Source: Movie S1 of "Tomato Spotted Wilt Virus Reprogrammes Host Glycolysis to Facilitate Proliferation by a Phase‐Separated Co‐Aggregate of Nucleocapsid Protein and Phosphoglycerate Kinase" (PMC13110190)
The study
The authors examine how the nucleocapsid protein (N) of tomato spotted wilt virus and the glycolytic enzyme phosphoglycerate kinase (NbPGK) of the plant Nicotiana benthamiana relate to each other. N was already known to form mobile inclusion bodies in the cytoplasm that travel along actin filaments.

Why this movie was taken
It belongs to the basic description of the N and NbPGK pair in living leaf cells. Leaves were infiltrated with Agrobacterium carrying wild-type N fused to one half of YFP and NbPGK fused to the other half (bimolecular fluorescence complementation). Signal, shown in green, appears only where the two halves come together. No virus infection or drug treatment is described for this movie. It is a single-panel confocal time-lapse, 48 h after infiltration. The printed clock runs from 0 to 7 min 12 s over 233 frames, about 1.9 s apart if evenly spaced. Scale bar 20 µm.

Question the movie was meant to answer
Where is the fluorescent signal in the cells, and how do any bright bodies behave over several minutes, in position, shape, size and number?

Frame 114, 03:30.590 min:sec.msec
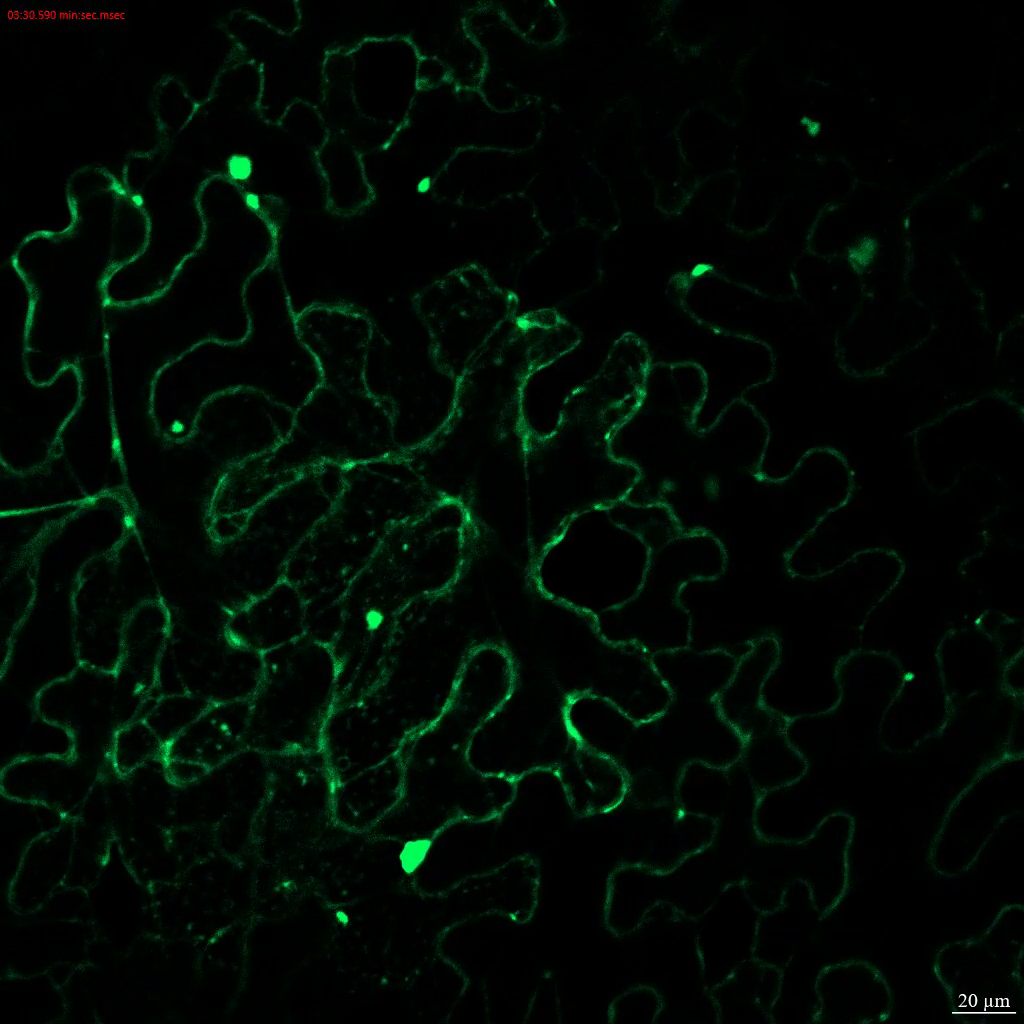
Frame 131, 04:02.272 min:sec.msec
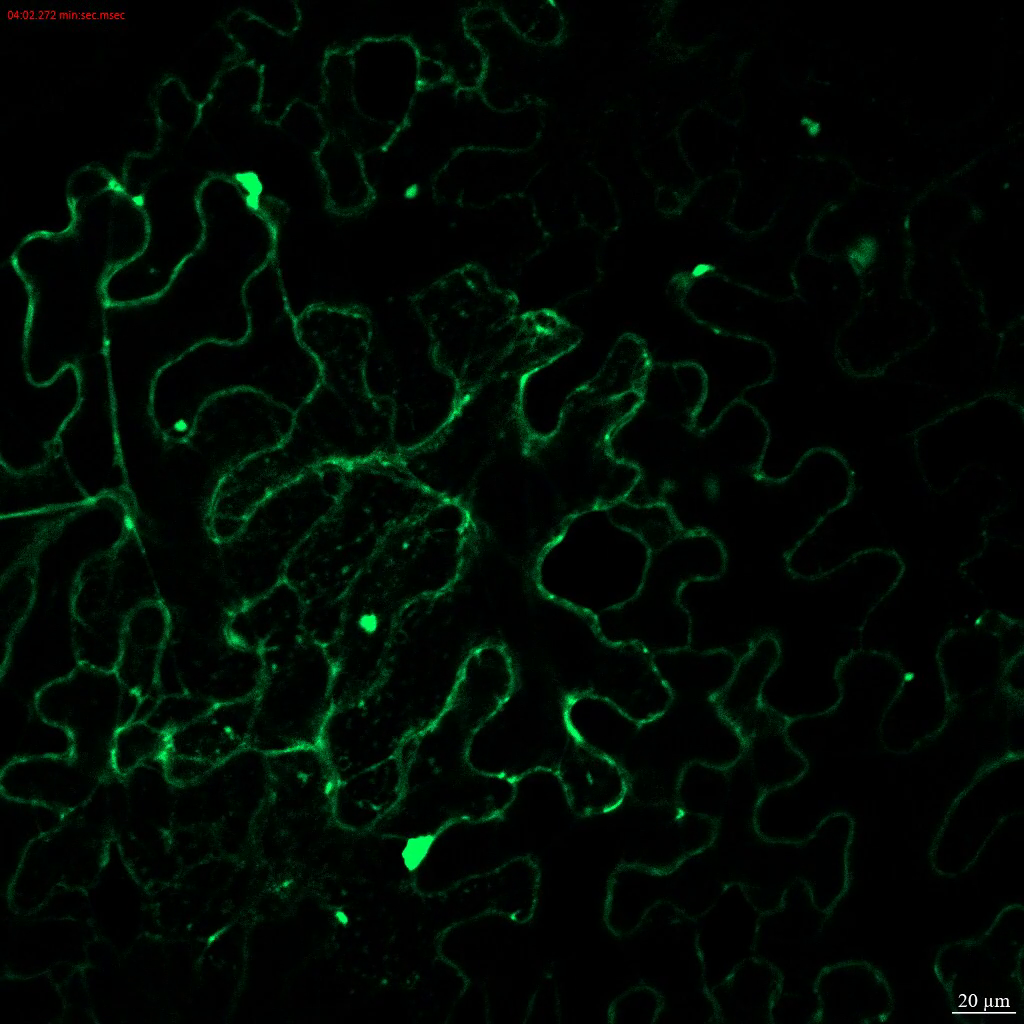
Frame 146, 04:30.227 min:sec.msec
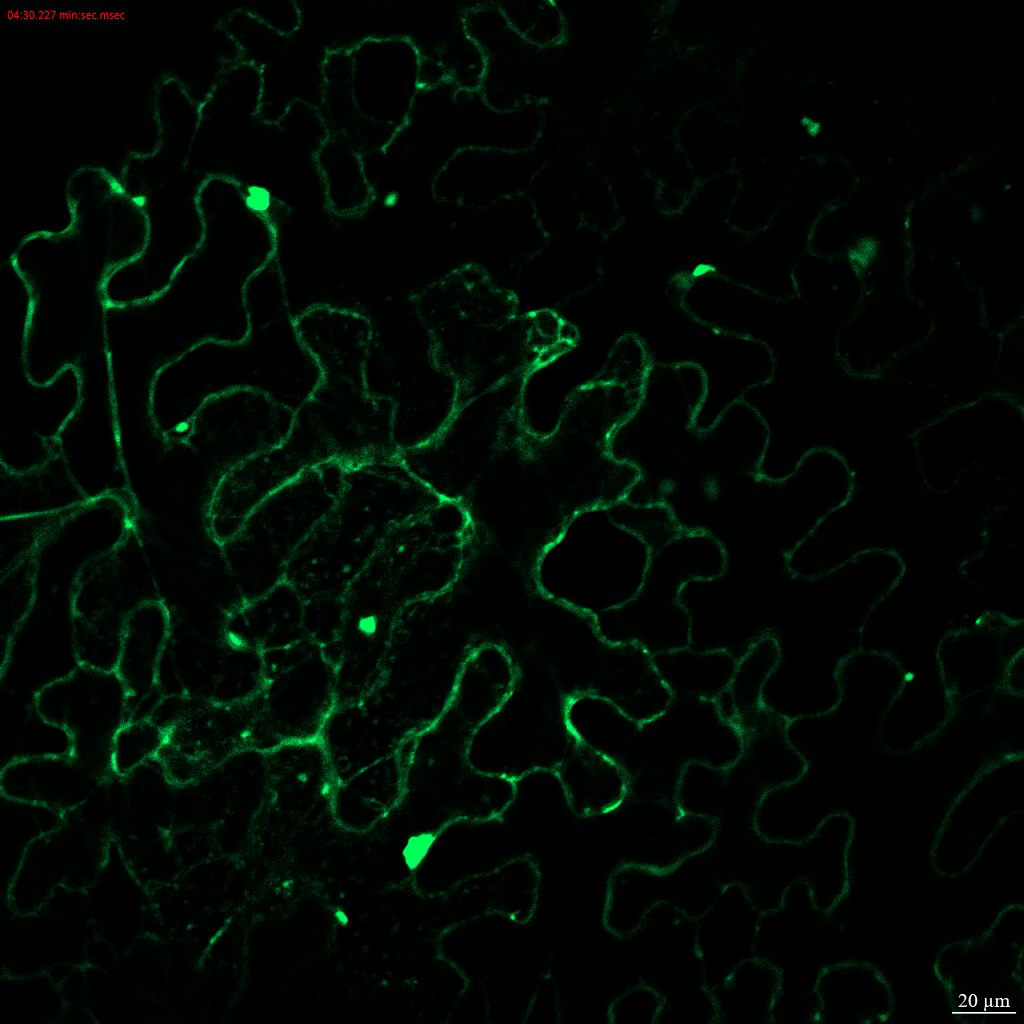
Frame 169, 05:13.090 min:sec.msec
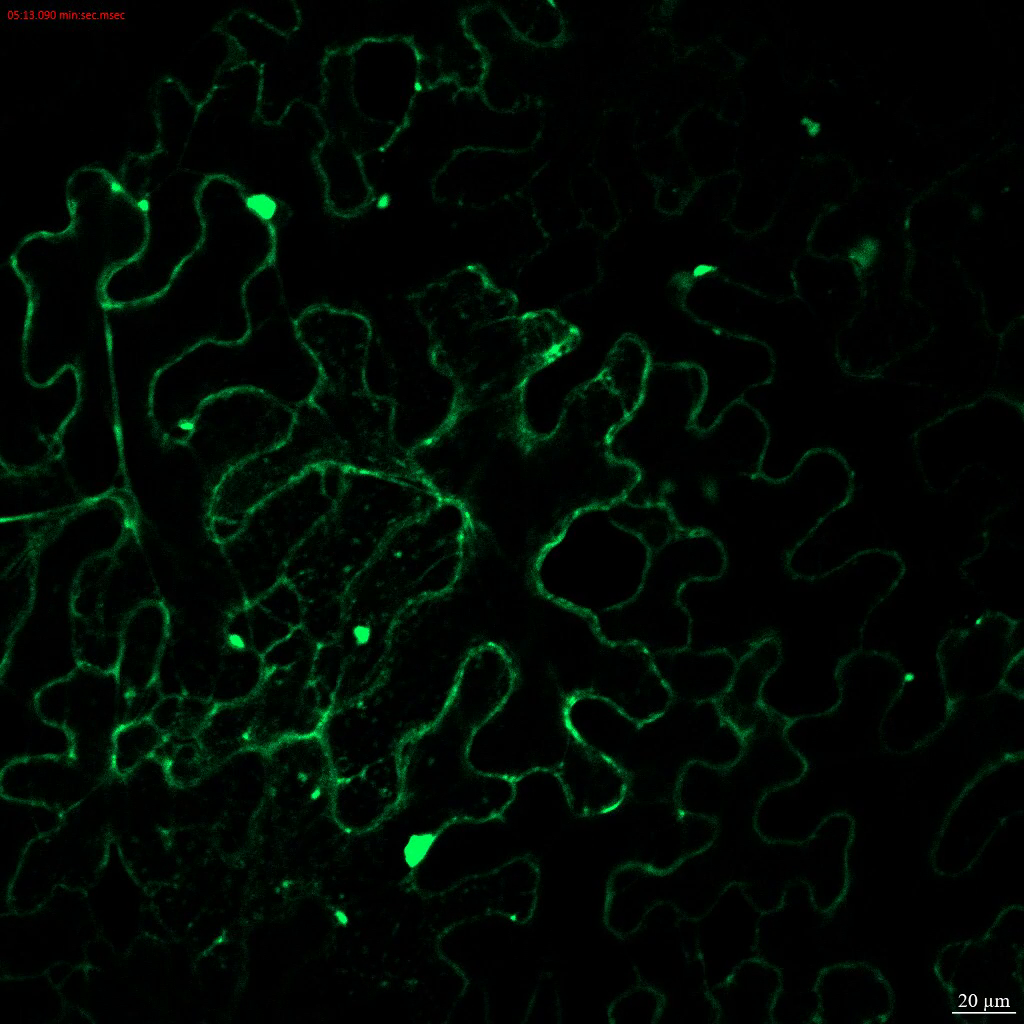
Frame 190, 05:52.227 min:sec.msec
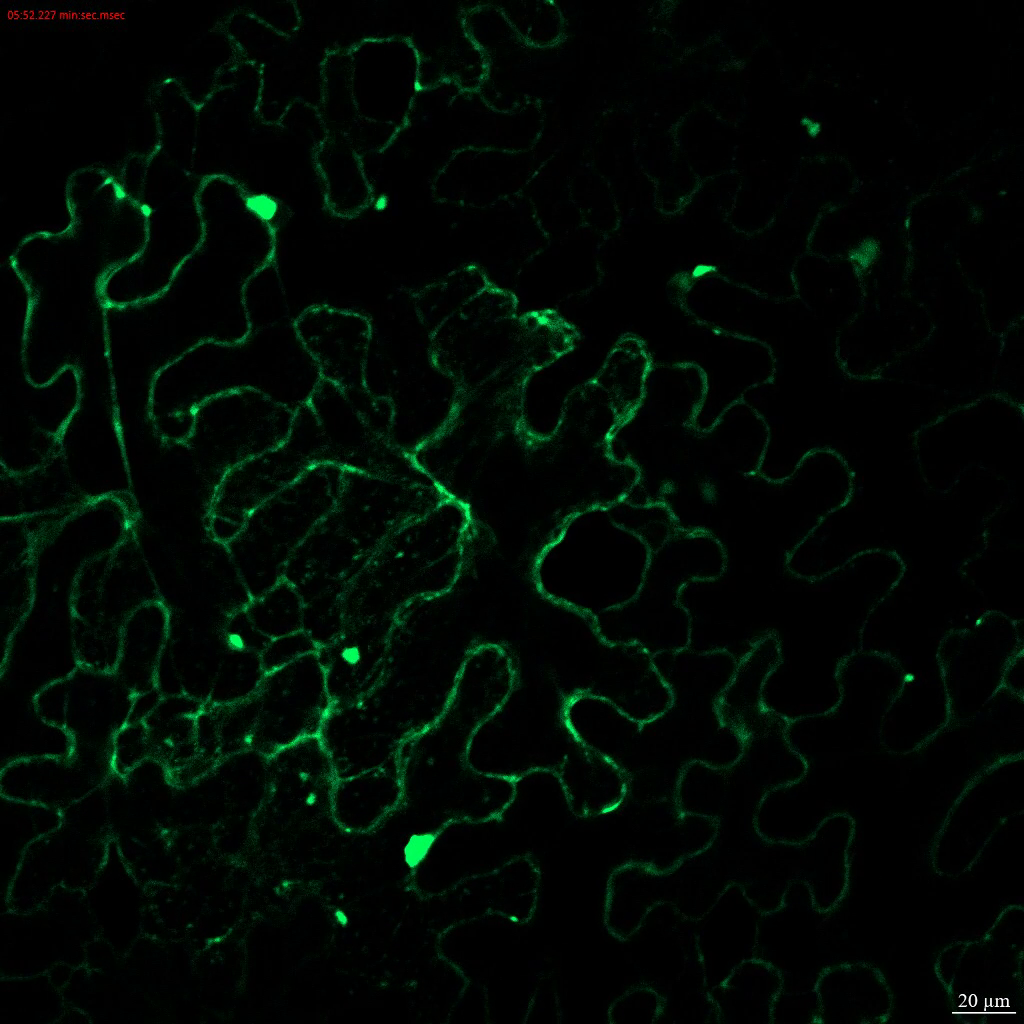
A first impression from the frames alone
Two inclusions coalesce with the smaller one acting as a fixed acceptor, then round up but never relax fully. Seen: the larger body moves and elongates toward a smaller body that stays on the peripheral layer. The outlines join by about frame 131, become compact by about 146, stretch again, and stay single to the end. The joint body ends where the smaller one had been. Established: liquid-like condensates fuse and relax, while gels or aggregates dock or relax slowly. Inference: rounding within tens of seconds followed by persistent elongation suggests a viscous or gel-like body held by wetting or tethering at the smaller body's site. N-NbPGK bodies would then be able to coarsen by transport-driven meeting. Saturation hides content mixing.

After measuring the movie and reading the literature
Published inclusion merger becomes round, then elongates again
In one event already published as a fusion, two bright protein bodies in a leaf cell join, become round in outline within about half a minute and then elongate again as they move on, so the final stretched shape does not by itself show that the merger was incomplete.

The first reader's description is right in outline, but this pair is the paper's own example of fusion. Its contents cannot be tested for mixing: the bodies are saturated, there is one plane, and neither nucleus nor actin is marked.

What is seen, in one event. A small body sits on the peripheral cytoplasm, almost motionless, for over three minutes. A larger, nearly round body moves toward it and stretches to aspect 1.65 before touching. The outlines join at frame 131 and no second body reappears to the end, about 190 s. Aspect falls from 2.08 to 1.07 in about 30 s, with a time constant near 14 s. It then rises again to 1.71 and settles between 1.5 and 1.6, while the body moves about 4 µm past the small body's old centre and lies against a dim dome, probably the nucleus.

'Never relaxes fully' is therefore wrong as worded: the outline became round, and the final elongation came afterwards. The small body was stationary before contact, but it did not keep the joint body in place. What stretched the body again is untested.

Several measurements limit even this. Rounding occurred in 1 of the 2 joined pairs measured. In Movie S2, made with the same proteins, a pair joined in outline and stayed lobed for about three minutes, its aspect rising to 2.7. In Movie S5 a touching pair of N-YFP bodies parted. The joint section area, 406 pixels, matches merging spheres, 405, better than the simple sum, 478, but section areas drift by a comparable amount without any contact, so this supports coalescence only weakly.

Elongation without fusion is common: 6 of 7 other tracked bodies reach aspect 1.5 or more. Yet five of those six are small, the large one lost 38% of its area and may have turned out of plane, and a body that travelled 41 µm stayed nearly round. The count shows that an elongated shape is not specific to fusion; it does not show what causes it.

A viscous or gel-like material is plausible, but that rests on photobleaching: about half recovered after 190 s in Figure 1h, and the spot was still visible at the end of Movie S3.

Figure 1e shows this pair at 0, 211, 240 and 280 s and the text calls it fusion and the bodies gel-like. Transport-linked fusion in this tissue is also published for a rhabdovirus protein. What is left is a time course and a later change of shape, from a single event. Low interest.

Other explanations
1. Gel held or wetted at the acceptor site, incomplete relaxation (first reader): about 12%. For: stationary small body, lasting aspect 1.5-1.6, slow FRAP, lobed S2 pair. Against: aspect reached 1.07 first; the joint body moved 4 µm past the site.
2. Docked or stacked bodies without mixing: about 13%. For: saturation hides a seam, no z-stack, the S2 pair stays lobed, and the area test cannot exclude it. Against: near-circular outline, one outline at >245, no parting in about 190 s.
3. Rotation or focus change gives the round or the elongated view: about 9%. For: single plane; the area drifts without contact, and by 38% in another body. Against: smooth change with visible neck and tail, little lateral drift.
4. Saturation or threshold artefact of the joining: about 1%. The gap is visible and closes steadily; one outline at >200 and >245.

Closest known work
Nearest: PMC13110190 (source, opened): same event as fusion, bodies gel-like by FRAP. Left as new: only the timing (30 s, tau about 14 s) and the later elongation, in one event.
PMC8887900 (opened at passages): BYSMV P granules in N. benthamiana epidermis move on ER/actin and fuse; 56.7% FRAP recovery in 150 s. Same kind of transport-linked fusion, other virus and protein.
PMC12451621 (opened at passages): TSWV N-GFP near nucleus and cell periphery at 2 dpi, cytoplasmic aggregates at 4 dpi; no live fusion in the passages read.
PMC8514506 (opened at passages): fusion of viscoelastic condensates in vitro takes 0.03-1.8 s at R = 3 µm; here about 14 s in a living cell with unknown forces.
PMC5498545, PMC11125917: abstracts only. Feng 2013 (N bodies on actin) is cited by the source; not found or read.

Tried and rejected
A colour channel free of saturation: none (fixed look-up colour). Reseparation: none. Drift, repeated frames, threshold: none explains the joining. Conserved-volume area test: kept only as weak, because section areas change as much without fusion. The body at (397,877) as sole control for elongation: withdrawn as decisive, since its area falls by 38%; replaced by counts over all tracked bodies. Areas at thresholds 80-100 are contaminated by the cortical layer. First crops cut off the large body, and the tables of a check were discarded.

